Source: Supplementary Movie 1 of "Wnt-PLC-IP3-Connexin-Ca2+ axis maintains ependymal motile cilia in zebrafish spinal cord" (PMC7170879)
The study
Ependymal cells line the central canal of the spinal cord and carry cilia. The authors use zebrafish embryos, with knockdowns, drugs and mutants, to test what Wnt signalling, calcium and the gap junction protein Connexin43 (Cx43) do in these cilia.

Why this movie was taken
It is the control for a companion movie of embryos injected with cx43 morpholino. A live Tg(bactin2:Arl13b-GFP) embryo, injected at the one-cell stage with control morpholino, is filmed at 2 days post-fertilization with a multiphoton microscope. Green is mouse Arl13b fused to GFP, which sits in the ciliary axoneme; it marks both motile and primary cilia. Single panel, dorsal view, anterior to the left. Scale bar 7.5 µm. The printed clock runs from 0 to about 2 min 1 s; the paper gives 6.7 frames per second, the supplement 67, and about half of the file's frames are repeats.

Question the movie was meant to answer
How do the spinal cord cilia of a control embryo behave over two minutes; do they move, and if so which ones and how?

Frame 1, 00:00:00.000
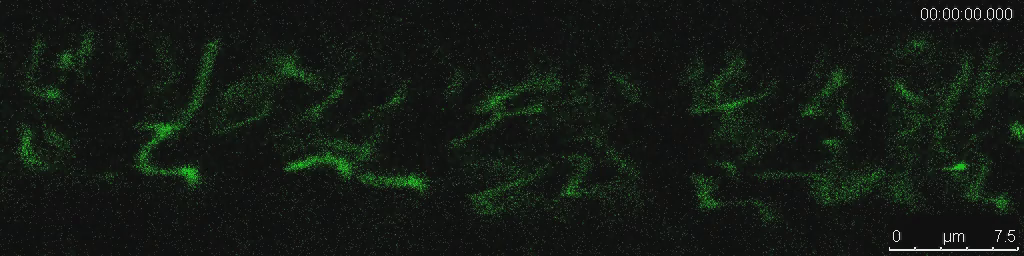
Ependymal cells line the fluid-filled central canal of the spinal cord and extend cilia from their apical surfaces into its lumen. Here Arl13b-GFP outlines the cilia, while the cell bodies, canal walls and cerebrospinal fluid are unlabelled. In zebrafish embryos, other work shows that many canal cells bear a single cilium, and that dynein-driven bending of the motile ones helps move the fluid. Primary cilia, which do not beat, serve mainly as signalling antennae. Because the reporter marks both kinds, only behaviour over time can separate them here. This control-morpholino embryo gives the baseline against which loss of Cx43 will be judged.

At the start, the canal holds a dense population of cilia, in a band roughly 11 µm wide running along the body axis. They are several micrometres long and point in varied directions, many slanting across the lumen. Some are crisp and bent, such as the arched cilium in the close-up, while neighbours are faint, broad smears. A smear could be a cilium sweeping during the scan, or one lying out of focus; a kink could likewise be a true bend, a scan distortion of a moving shaft, or two overlapping cilia. Beating is therefore plausible but not yet shown.

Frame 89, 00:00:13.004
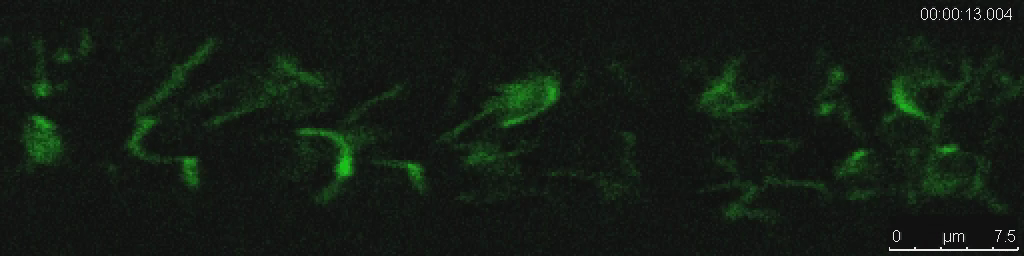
Many of the ependymal cilia are motile and beat in place, which settles the doubt in the first note. The cilium beside the arched one's position is not carried away. The arched cilium itself turns into a straighter slanting shaft, then a hook, and returns to earlier poses more than once within 13 s. Further posterior, another cilium alternates between a slanting streak and a broad oval smear that narrows to one end, as expected of a shaft sweeping about an anchored base. Repeated return to the same poses fits dynein-driven bending rather than passive drift.

Not every cilium does this: a few small spots near the anterior end barely move, and could be primary cilia, resting motile cilia or shafts seen end-on.

In other work, zebrafish canal cilia beat around 10 Hz or faster, so each scan probably mixes several beat phases. The zigzags may therefore be scan distortions, and neither beat frequency nor true waveform can be read here.

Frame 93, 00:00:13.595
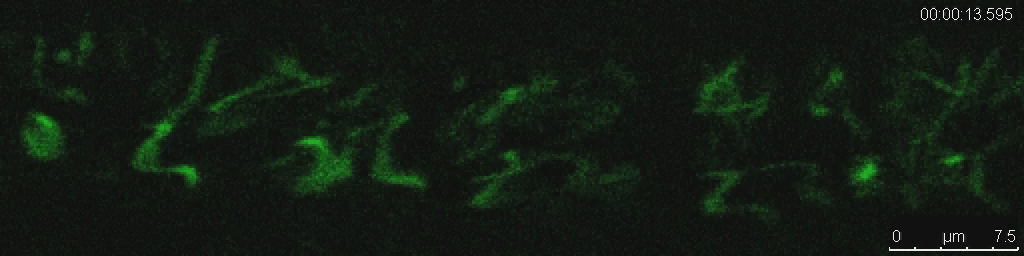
Several ependymal cilia keep beating about fixed points, and three successive scans within 0.6 s now show where some are probably anchored. In the cilium posterior to the arched one, the posterior end hardly shifts while the rest goes from a nearly horizontal shaft to an upright L, as expected if its basal body is docked there and dynein bends the free length. The arched cilium flattens, then spreads into a broad fan below a sharp upper arc, so its lower part probably moved most during that scan.

Near the anterior end, an oval signal keeps its place while a bright arc within it changes. A cilium seen nearly end-on and sweeping a cone could produce this, but that is a guess. A short streak near the posterior end stays put, making it a candidate primary or resting cilium.

At the beat rates reported elsewhere, several cycles would pass between scans, so these poses are not successive stages of one stroke.

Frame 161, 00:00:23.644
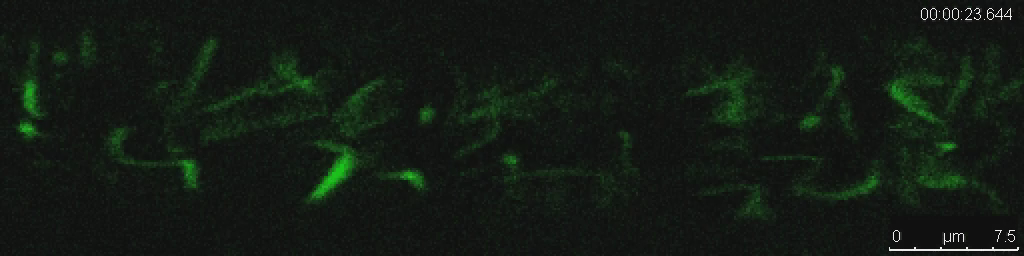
The motile ependymal cilia keep beating throughout these 10 s, with no visible stop or progressive change, which is the steady baseline expected of a control canal. The arched cilium contracts to a compact bright spot, reappears as a U and then an arch, and ends as a bright slanting shaft. Its axoneme cannot shorten and regrow within seconds, so it probably swings through the focal plane, making the beat three-dimensional, although scan timing also distorts these poses. Its neighbour changes just as much while its posterior end stays nearly fixed, supporting a docked base there.

Toward the anterior end, what looked like one long bent cilium is probably two: the upper slanting shaft keeps its upper end in place and at most tilts slowly, while the lower part switches between zigzag and hook from scan to scan. The shaft is a better candidate for a primary or resting cilium than the posterior streak, which becomes hard to separate from changing loops around it. Arl13b-GFP alone cannot decide which type it is.

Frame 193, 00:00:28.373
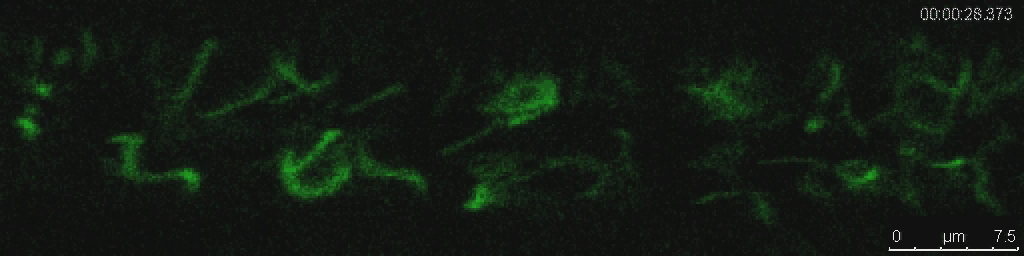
The motile ependymal cilia go on beating in place, with no sign of slowing or synchronising. The arched cilium shows as an arc, a compact spot and finally a U joined to a straight shaft. Together these trace about 8 µm, longer than its earlier 5-6 µm outline, so the final loop is probably one axoneme caught at several beat phases, or overlapping cilia, rather than a true coil.

At the anterior end, a compact signal twice opens into a ring about 2 µm across and closes again. This strengthens the guess that a cilium there sweeps a cone while seen nearly end-on, although scan distortion could contribute. The spots beside it remain steady.

The anterior slanting shaft again keeps its place and angle, and remains the best primary or resting candidate. The short posterior streak persists but shifts by roughly 1 µm and changes tilt, so my earlier statement that it stays put was too strong; it may be moving or pushed by neighbouring flow.

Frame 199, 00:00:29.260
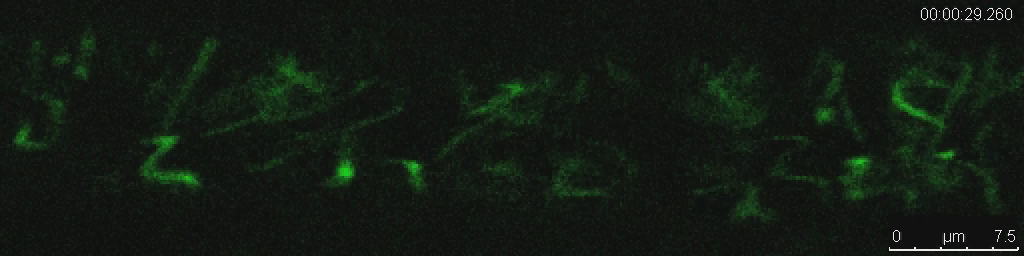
The motile ependymal cilia keep beating in place, and their fixed points begin to look organised. In the zigzag cilium toward the anterior end, the arched cilium's neighbour and another further posterior, the posterior end stays within about half a micrometre over 0.9 s while the rest bends through hooks and zigzags. If these ends mark docked basal bodies, the cells share an orientation, as planar polarity would produce. However, other work describes floor-plate cilia tilting posteriorly, the opposite direction, so without a basal-body label the base assignment stays tentative.

The arched cilium collapses from its loop to a short block, then a bright spot that hardly moves between the last two scans. Probably its shaft is seen nearly end-on, stacking Arl13b-GFP along the line of view. A faint curved line twice reaches toward it from the slanting shaft nearby, suggesting either one axoneme or two crossing cilia.

The anterior slanting shaft remains steady.

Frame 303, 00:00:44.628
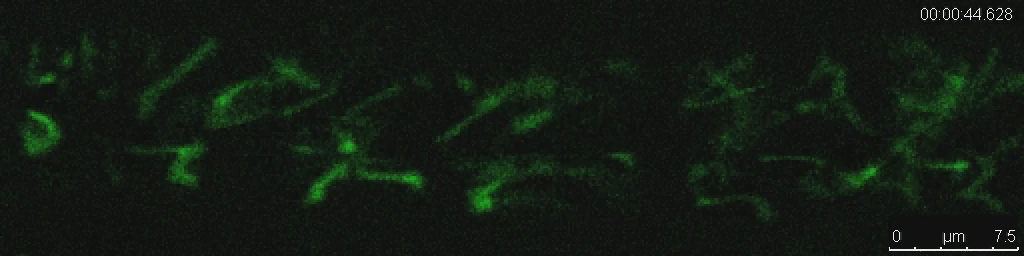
Motile ependymal cilia keep beating about their anchors for another 15 s, with no visible pause or decline. The arched cilium's neighbour shows this best: its posterior end stays within roughly half a micrometre while the rest changes from a hook to a tall L and then a flat shaft, strengthening the case for a docked base there.

The arched cilium re-emerges from the compact spot as a long arch and then swings its free, anterior part about 2 µm toward the canal's edge in the last scans. Its posterior end carries Arl13b-GFP in every scan of this interval, whereas the place reached near the edge is occupied in only about half, so the base is probably posterior here too. Another cilium further posterior repeatedly brightens at its anterior end; brightness at a turning point need not mark a base, so this does not contradict posterior anchoring.

The anterior slanting shaft keeps its upper end while its lower end tilts by about 1-1.8 µm. The tilt builds up over seconds and successive scans look alike, unlike the beating cilia, so it is probably a primary or resting cilium pushed slowly by the fluid rather than a beating one.

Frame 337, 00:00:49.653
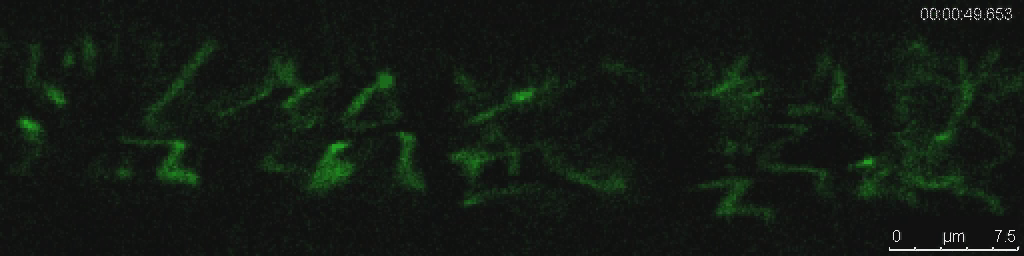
The motile ependymal cilia beat steadily through these 5 s, and neighbouring cilia seem not to be phase-locked. The arched cilium takes almost the same hooked pose twice, about 3 s apart; the first time its neighbour stands upright, the second time it lies flat. A constant phase relation should pair matching poses, so each cilium probably runs its own dynein-driven cycle, weakly coupled through the fluid. Two matches are few, however, and similar outlines can hide different beat phases.

The neighbour's posterior end again stays near one place, as does that of the zigzag cilium toward the anterior end, supporting docked bases there. The arched cilium's free part swings about 1.5-3 µm while its posterior end stays lit in every scan, as expected of the same arrangement.

The ring near the anterior end alternates between ring and compact spot in successive scans, probably because slow sampling catches a fast sweep at nearly opposite phases.

The anterior slanting shaft keeps its upper end, but twice joins the zigzag cilium in one continuous curve, most simply because the two overlap.

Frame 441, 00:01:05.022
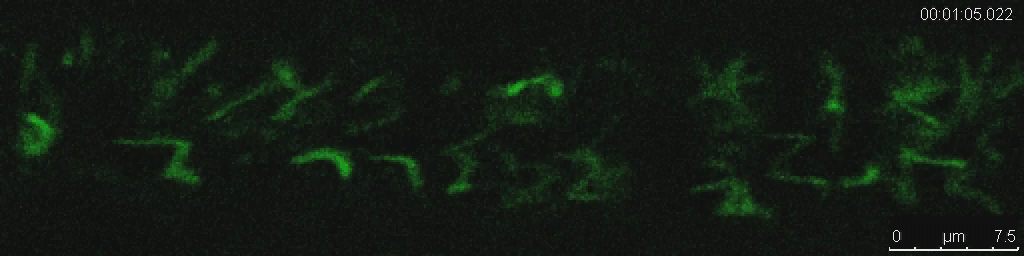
The motile ependymal cilia keep beating in place, and one in mid-canal shows its reach most clearly. From a slanting shaft it spreads into an oval roughly 4 µm long and 2.5 µm across, opens into loops, then appears as an arch with bright ends. The posterior end of the shaft, close to the opposite canal edge from the arched cilium, carries Arl13b-GFP in every scan, while the faint stem that often leads anteriorly is lit in only about a third. The fixed posterior end is therefore the better candidate for the base, and the stem is probably the far, fast-moving part of this cilium or an overlapping one. That agrees with the posterior anchoring along the other edge, and again runs against the posterior tilt reported for canal cilia (PMC6989091), so the assignment needs a basal-body label.

The arched cilium holds nearly the same arch 2.4 s apart, while its neighbour changes from a tall L to flat. Two compact spots earlier show the same mismatch, supporting independent beating. Near the anterior end, the ring opens twice more, again consistent with a cone-like sweep.

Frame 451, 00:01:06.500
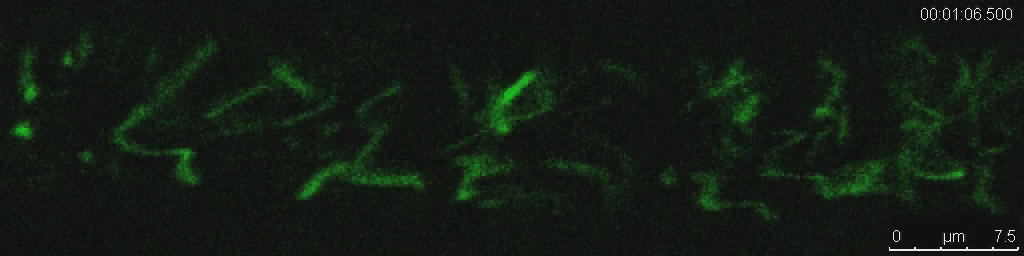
The motile ependymal cilia keep beating in place without a visible pause, and the arched cilium's attachment is clear here. Its posterior end stays within roughly half a micrometre while its anterior end swings about 2 µm toward the canal edge, so its base is probably posterior, as in its neighbour and the zigzag cilium. The last scan joins the arched cilium to that neighbour, most simply by overlap.

For the first three scans the arched cilium keeps a similar arch while its neighbour goes from hook to flat to tall L, again fitting independent beating. The arch need not have been still: scans may have caught it at similar phases.

The mid-canal cilium twice shows the same bright slanting shaft 1.2 s apart, with its posterior end in the same place, consistent with a posterior anchor. Between these a round Arl13b-GFP spot about 1 µm across appears beside it, then on the faint stem, then past it, moving roughly 3 µm anteriorly and across the canal in 0.6 s. Something drifting in the fluid would do this, although a cilium seen end-on could mimic one such scan.

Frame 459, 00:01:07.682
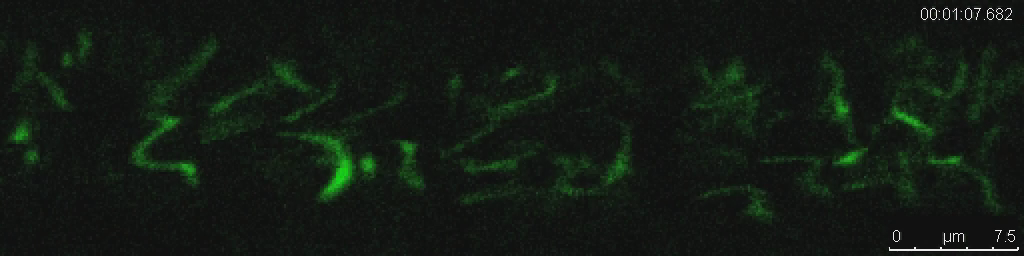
The cilia keep beating, and the clearest new event is probably cargo moving through the fluid they stir. A round Arl13b-GFP spot about 1 µm across starts near the mid-canal cilia, passes the neighbour's hook and ends beside the arched cilium. It travels about 5 µm anteriorly in 0.9 s, roughly 6 µm/s. A fainter spot near the anterior end shifts the same way over the last three scans, about 3 µm in 0.6 s. These could be vesicles or shed ciliary membrane carried by cerebrospinal fluid; other work reports canal flow peaking near 5 µm/s, running anteriorly in its dorsal part (PMC6989091). Separate cilia caught end-on could mimic the track, but the spot is present in every scan of it.

The arched cilium swings widely: its free part goes from a slanting shaft reaching the canal edge to a crescent with a second, inner arm, while its posterior point stays lit in every scan. It probably turns about that posterior base, and the lower end near the edge is part of the swinging shaft. The neighbour still pivots about its posterior end.

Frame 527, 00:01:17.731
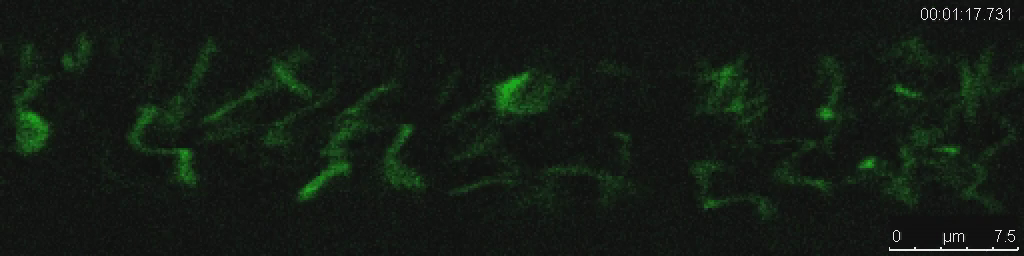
The motile ependymal cilia keep beating without pause or decline, and those along one edge of the canal again appear to share an orientation. In the zigzag cilium, the arched cilium's neighbour and a third further posterior, the posterior end stays within roughly half a micrometre for 10 s while the rest bends. The arched cilium fits them: its posterior end stays within about 0.7 µm while its other end swings up to 2.7 µm. A shared posterior anchor suggests planar-polarised basal bodies in these cells, although neither is labelled here.

The round spot is no longer separate in the next scan, 0.3 s later, nor in those that follow. At 6 µm/s it should still be in the field, so it either left the focal plane, was hidden behind the arched cilium at first, or was a cilium seen end-on, which makes the flow reading less certain.

The mid-canal cilium ends as a bright oval about 4 µm long, again consistent with a wide sweep.

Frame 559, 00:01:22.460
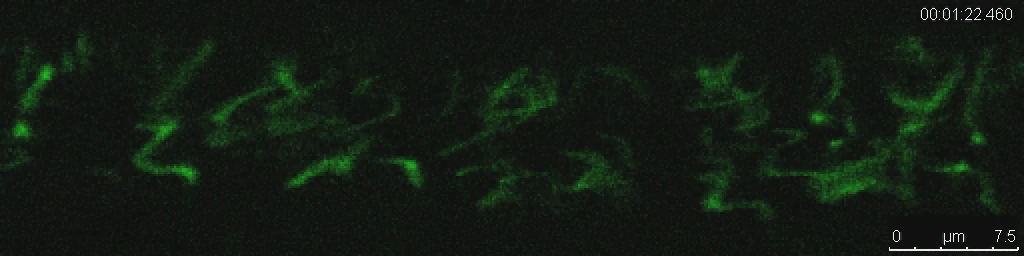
The motile ependymal cilia keep beating without pause, and the arched cilium again fits a posterior anchor. Its posterior end stays within about 1 µm while its anterior end swings roughly 3-4 µm, from slanting shaft to arch to steep bend and back. One scan shows a C with its vertex near that anchor, perhaps two opposite beat positions captured at different scan times, so the bend need not be real.

The neighbour keeps a similar hook over about 1.5 s while the arched cilium changes strongly, and later the reverse occurs, again favouring independent beating. A compact spot appears posterior to the neighbour, reaches the neighbour's free part in the next scan and the gap before the arched cilium in the one after, about 5 µm anteriorly in 0.6 s, then merges with the arched cilium. Drifting cargo fits this better than a cilium seen end-on. Another spot, near the opposite edge, moves about 2 µm posteriorly in 0.6 s at about the same time, so the flow may recirculate locally.

The mid-canal cilium opens into a loop about 4 µm long whose posterior end stays in place, supporting a posterior anchor there; a faint stem extends anteriorly. The anterior slanting shaft keeps its upper end.

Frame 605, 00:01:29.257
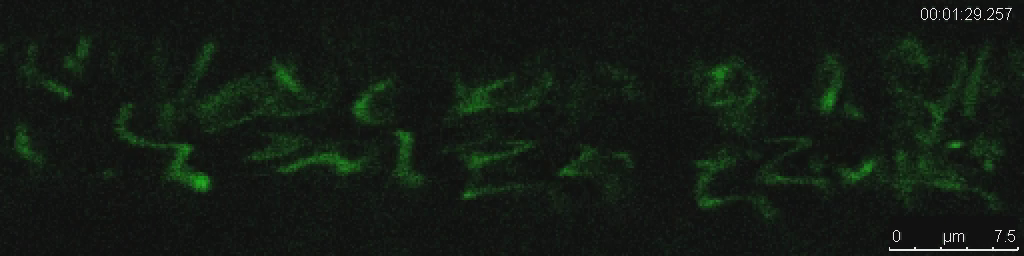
The motile ependymal cilia keep beating without pause, and the fluid they stir may again be carrying material anteriorly. Round Arl13b-GFP spots appear at several places, and those seen seconds apart cannot be joined into one track. One does hold over successive scans: a spot near the arched cilium moves about 5 µm anteriorly in 0.6 s, then settles beside the zigzag cilium's posterior end and stays there for the last 2 s or so. A drifting particle that sticks or enters slow fluid near the wall would fit. Another compact spot near the arched cilium's posterior end recurs over several seconds with loops between, so it is probably that cilium turning end-on, before a wavy shaft returns.

The mid-canal cilium shows nearly the same bright slanting shaft several times, with ovals, arcs and a zigzag between. These repeats mark a stable beat path, not a period of seconds. The neighbour flattens once, then stands upright again, while its posterior end stays within about 0.3 µm, the firmest anchor so far. The anterior slanting shaft keeps its upper end.

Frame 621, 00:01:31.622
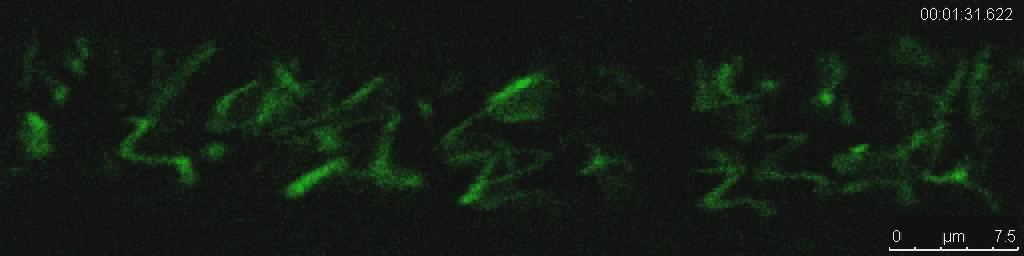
The motile ependymal cilia keep beating in place without slowing, and their anchors hold. The third cilium along that edge, posterior to mid-canal, shows this best: it takes nearly the same compact peaked pose twice, 1.2 s apart, with a hook between, while its posterior end stays within about 0.3 µm. The arched cilium's neighbour goes from upright to hook to flat and back to a tall L about a posterior end that shifts roughly 0.5 µm. Over the last three scans the arched cilium keeps a broadly similar slanting shaft while its neighbour changes strongly, again favouring independent beating.

The mid-canal cilium passes from an oval smear to a bright shaft with a loop and a long anterior stem. Its posterior end is lit in nearly every scan and the stem in only about half, supporting a posterior anchor with the stem as the swinging part.

Small round spots appear, but none forms a convincing track, so this interval adds no support for anterior flow. The anterior slanting shaft keeps its upper end; its lower end again merges with the zigzag cilium, probably by overlap.

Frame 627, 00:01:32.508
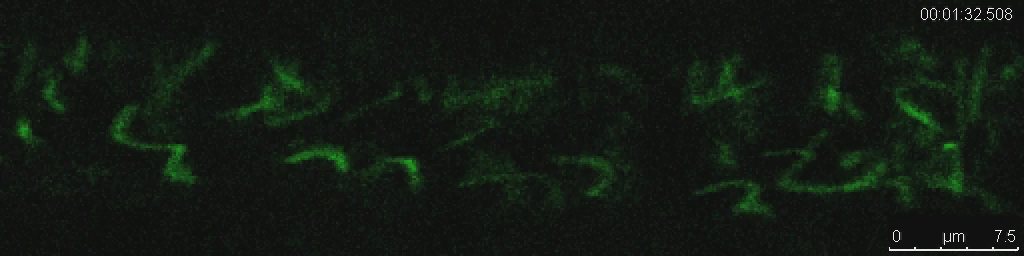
The motile ependymal cilia keep beating, and those along one canal edge again pivot posteriorly. In the zigzag cilium, the arched cilium's neighbour and the third cilium past mid-canal, the posterior end stays within about 0.4 µm over 0.9 s, as docked basal bodies would allow. The arched cilium's posterior end holds within about 0.7 µm while the rest goes from a slanting shaft to a boomerang, then an arch. The boomerang combines arms resembling the poses before and after it, supporting the idea that one scan captures two beat positions.

The neighbour alternates tall L, hook, tall L, hook. This is probably stroboscopic sampling of a much faster beat. In the last two scans the arched cilium stays arched while the neighbour changes, again favouring independent beating.

The anterior ring opens for two scans, then closes to a spot, consistent with a cone-like sweep. A round spot starts posterior to the zigzag cilium, passes below its bend and emerges beyond it, about 5 µm anteriorly in 0.6 s, then is gone. That suits a particle carried anteriorly, though three scans make a short track.

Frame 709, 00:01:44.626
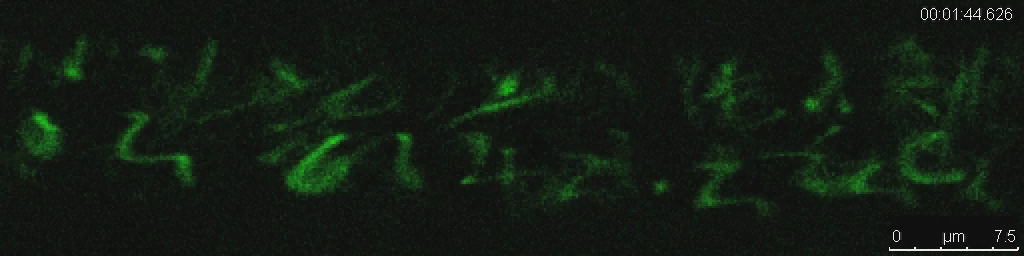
The motile ependymal cilia beat through another 12 s without visible decline, and anchoring along one canal edge holds again. The neighbour's posterior end stays within about 0.3 µm, and those of the zigzag and arched cilia within about 0.5 µm until the last scan, supporting docked bases. The arched cilium then opens into a loop of roughly 8 µm, one arm sharp and one smeared, probably one axoneme caught at two beat positions; the smeared arm still leads back toward the anchor.

The neighbour and zigzag cilium both change pose between 1:38.7 and 1:40.5, but each passes through other poses in that time, so this gives no sign that they beat together.

The anterior cilium broadens from a spot to a ring about 2 µm across, consistent with a cone-like sweep. In the last scans a round spot in the gap before the third cilium drifts about 2 µm anteriorly in 0.9 s. At roughly 2 µm/s it moves more slowly than the quick spots seen earlier, as expected of a particle in slower fluid near the canal edge.

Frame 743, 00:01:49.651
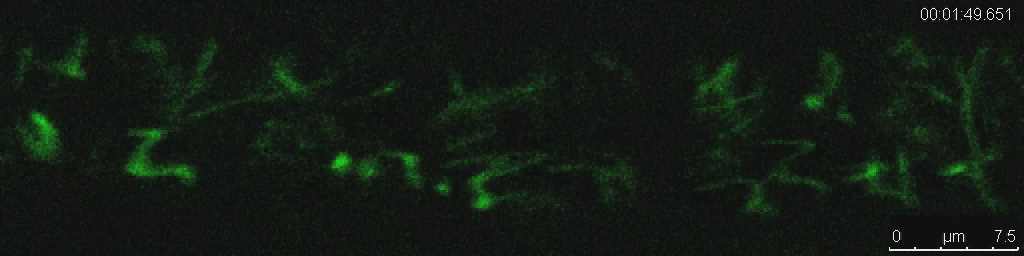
The motile ependymal cilia keep beating steadily, and the arched cilium now gives good evidence that its sharp bends combine more than one beat position. It shows almost the same crescent twice, 2.7 s apart, and between and after these a shorter, flatter arch. The arch's posterior end stays within about 0.3 µm, and the crescent's two arms meet close by, as expected if an axoneme pivoting there was scanned on opposite swings. It then collapses to a compact spot near that anchor, probably turning end-on.

The two crescents coincide with a flat and then an upright neighbour, again favouring independent beating. The zigzag cilium keeps nearly the same Z for 2.7 s while that neighbour alternates between flat and upright, so this pair does not look coupled either.

A round spot lingers beside the canal edge for about 2.5 s, shifting about 1 µm anteriorly, then back posteriorly and anteriorly again. A similar spot that appears about 3 µm further posterior half a second later is probably another one. This differs from the quick anterior movement of earlier spots; it may be tethered material, particles in slow near-wall fluid, or a cilium end-on.

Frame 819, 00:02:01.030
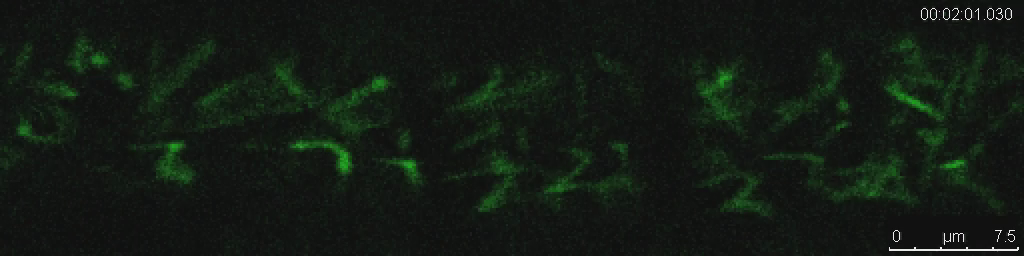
The motile ependymal cilia are still beating at two minutes, so this control canal keeps up a sustained beat, although frequency remains unreadable from the sequence of scans. Along one canal edge, the posterior ends of the arched cilium's neighbour, the zigzag cilium and the arched cilium stay lit in every scan of this interval while their free parts bend, the best evidence for docked, similarly oriented bases. The arched cilium's anterior end swings up to 4 µm about that anchor. One scan shows two arms meeting near it, again fitting two beat positions captured together.

The zigzag cilium repeats nearly the same Z in four scans while the neighbour is hooked, upright, blocky or flat, again favouring independent beating of these two.

The anterior cilium alternates between paired spots and a ring, consistent with a cone-like sweep. The anterior slanting shaft keeps its upper end, though its lower part is faint, and the short posterior streak roughly holds position; whether they are primary or resting motile cilia stays open. Round spots come and go without a clear track here, so this interval adds nothing on flow.

